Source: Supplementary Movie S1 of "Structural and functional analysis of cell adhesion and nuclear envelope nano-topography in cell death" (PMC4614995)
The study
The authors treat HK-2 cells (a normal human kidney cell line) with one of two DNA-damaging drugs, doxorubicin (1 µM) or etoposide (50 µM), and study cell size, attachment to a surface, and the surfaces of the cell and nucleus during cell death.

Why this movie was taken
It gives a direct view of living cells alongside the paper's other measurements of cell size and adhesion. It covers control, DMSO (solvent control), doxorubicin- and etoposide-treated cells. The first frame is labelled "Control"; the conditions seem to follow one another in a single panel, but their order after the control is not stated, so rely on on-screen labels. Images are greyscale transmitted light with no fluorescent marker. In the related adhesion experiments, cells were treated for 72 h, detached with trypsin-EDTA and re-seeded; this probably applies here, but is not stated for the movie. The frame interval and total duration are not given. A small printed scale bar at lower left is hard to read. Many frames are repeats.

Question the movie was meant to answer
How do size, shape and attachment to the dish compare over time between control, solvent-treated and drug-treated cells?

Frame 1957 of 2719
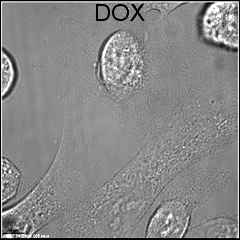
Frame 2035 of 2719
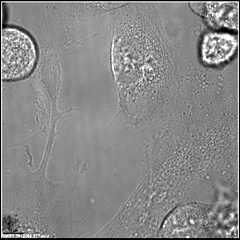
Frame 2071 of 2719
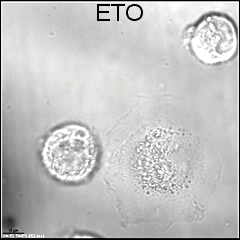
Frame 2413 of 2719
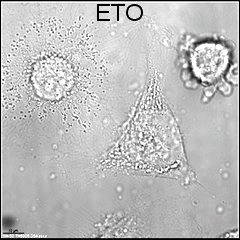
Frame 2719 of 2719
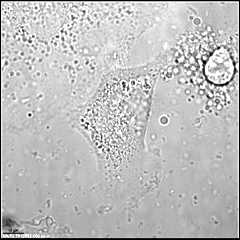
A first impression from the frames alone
Granules disperse in radial rows far beyond the former cell edge while a sharp central dome persists, then fades. Seen: at 2330 dark, discrete granules crowd and overhang the rim of a rounded body. By 2408-2413 they form roughly radial rows well outside a smaller, sharply bounded centre. By 2486-2719 they cover a wide area as separate dots and the centre fades. They look larger, more separate and more radial than the perinuclear clusters of the other drug-treated cells. Established: plus-end transport can move lysosomes outward on radial microtubules, and vesicles can be left on retraction fibres. Inference: this may be large-scale lysosome or vesicle dispersal into a nearly invisible lamella. It could also be beaded membrane on the substrate, or content released from a failing cell. The notes favour spreading, but the dots could lie inside or outside the plasma membrane.

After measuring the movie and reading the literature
Granules flow into a thin newly spread skirt
In one etoposide-treated kidney cell that had sat round for about an hour, a very thin, hard-to-see skirt spread out first and the granules then moved out into it, so they most likely lie inside a spreading cell and not beyond its edge.

What cannot be tested comes first. There is no membrane, viability or organelle marker, and images about 96 s apart with focus jumps defeated tracking of single dots. So containment inside the membrane, the identity of the granules and what moves them are inferences.

What is seen: the left etoposide cell stays round for about an hour, then its granules spread outward. Their front moves from 15 µm from the centre (frame 2311) to 34 µm (2461), about 0.45 µm/min, with very few dots outside it. This was followed from start to finish in 1 of 4 etoposide cells. A second, at the bottom edge, is already dispersed when it appears. The other two keep granules clustered: the middle cell within a wide lamella, and the right cell until it abruptly rounds and blebs.

The first reader's framing needs correcting. Before the granules leave, a thin ruffled edge is visible at about 20-31 µm (2306) and 23-33 µm (2311), while the dots reach only 15-17 µm. The 'former edge' was therefore the outline of the dome, not the cell margin. The margin is lost from view after about 2321. The 'radial rows' are not supported: alignment is mixed in sign, though weak rows are not excluded. Dot size varies with focus.

The best reading, at about 85% for this cell, is ordinary two-step spreading: lamella first, inner cytoplasm second. Both doxorubicin cells examined also extend a lamella before the granules follow. But there the granules spread less or much later, and the middle etoposide cell never disperses them fully. A wide lamella is thus not enough on its own to explain how far the dots travel, which leaves room for active transport. My front measure on the doxorubicin cell was not clean, so that repeat is visual only. Leakage from a failing cell is less likely, about 8%, because the front is gradual and bounded and this cell does not bleb.

The paper shows this cell in Fig. S2A without comment and reports wide adhesion and slow attachment. Its AFM images show pits around the dome after both drugs, read as ruptures; the movie cannot say whether these relate to the dots. The nearest paper opened, PMC7591908, reports peripheral lysosomes after radiation. What is left as new is only the live order of events in one unmarked cell, so the score is low.

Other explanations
1. Motor-driven (kinesin/Arl8) vesicle dispersal added on top of spreading: about 30% that it contributes (compatible with the main explanation). For: spread cells nearby keep granules clustered, so something extra may act here; DNA damage can push lysosomes outward. Against: identity unknown, no runs resolvable, no strong rows, slow front of 0.45 µm/min; a slow front does not exclude bidirectional transport.

2. Content released from a failing cell, or settling debris: about 8%. For: toxic drug, much floating debris, the right cell abruptly rounds and blebs, and no viability dye. Against: gradual bounded front with few dots outside, ruffle beforehand, no blebbing or collapse of this cell.

3. Beads on retraction fibres: about 3%. Against: the visible edge advances before the dots leave and the dots move outward from the rim.

4. Focus artefact for the whole effect: about 2%. Focus jumps alter dot size, but sharp frames alone widen steadily.

5. Dots belonging to an overlapping flat cell: about 2%. There is one at the bottom left, but the annulus is centred on this cell and grows from its rim.

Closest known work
PMC7591908 (opened, passages), nearest: breast cancer cells surviving radiation have LAMP1 lysosomes shifted to the periphery through Arl8b/BORC. Same: DNA damage and outward organelles. Differs: identified lysosomes, settled cells, fixed images, radiation.
PMC3240744 (opened, passages): Arl8 and SKIP link lysosomes to kinesin-1 and move them outward. Same: peripheral vesicles. Differs: mechanism shown with markers; not drug-treated or re-plated cells.
PMC4614995 (opened; source): shows this cell and reports expanded adhesion area; does not describe granules.
PMC9800408 (not opened; abstract opening): etoposide and other drugs permeabilise lysosomes through p53; not position.
PMC6590062 and PMC10505911 (not opened; abstract openings): vimentin in early adhesion; vimentin anchoring ER and endolysosomes.
Left as new: only the live order (thin edge first, granules about 10-40 min later) in one re-plated etoposide cell. That inner cytoplasm follows the lamella is textbook from memory; my searches did not return a paper showing it.

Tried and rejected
Patch tracking: median match 0.31-0.48, and the reference patch also matched poorly, so it says nothing about transport. First front rule stopped at inner gaps in three frames and gave 0.19 µm/min; replaced by a gap-tolerant rule giving 0.45. Radial rows: not above null in a consistent way. Best-fit dot scale: saturates at its smallest setting, not used. Same front measure on the DOX right cell: not clean.

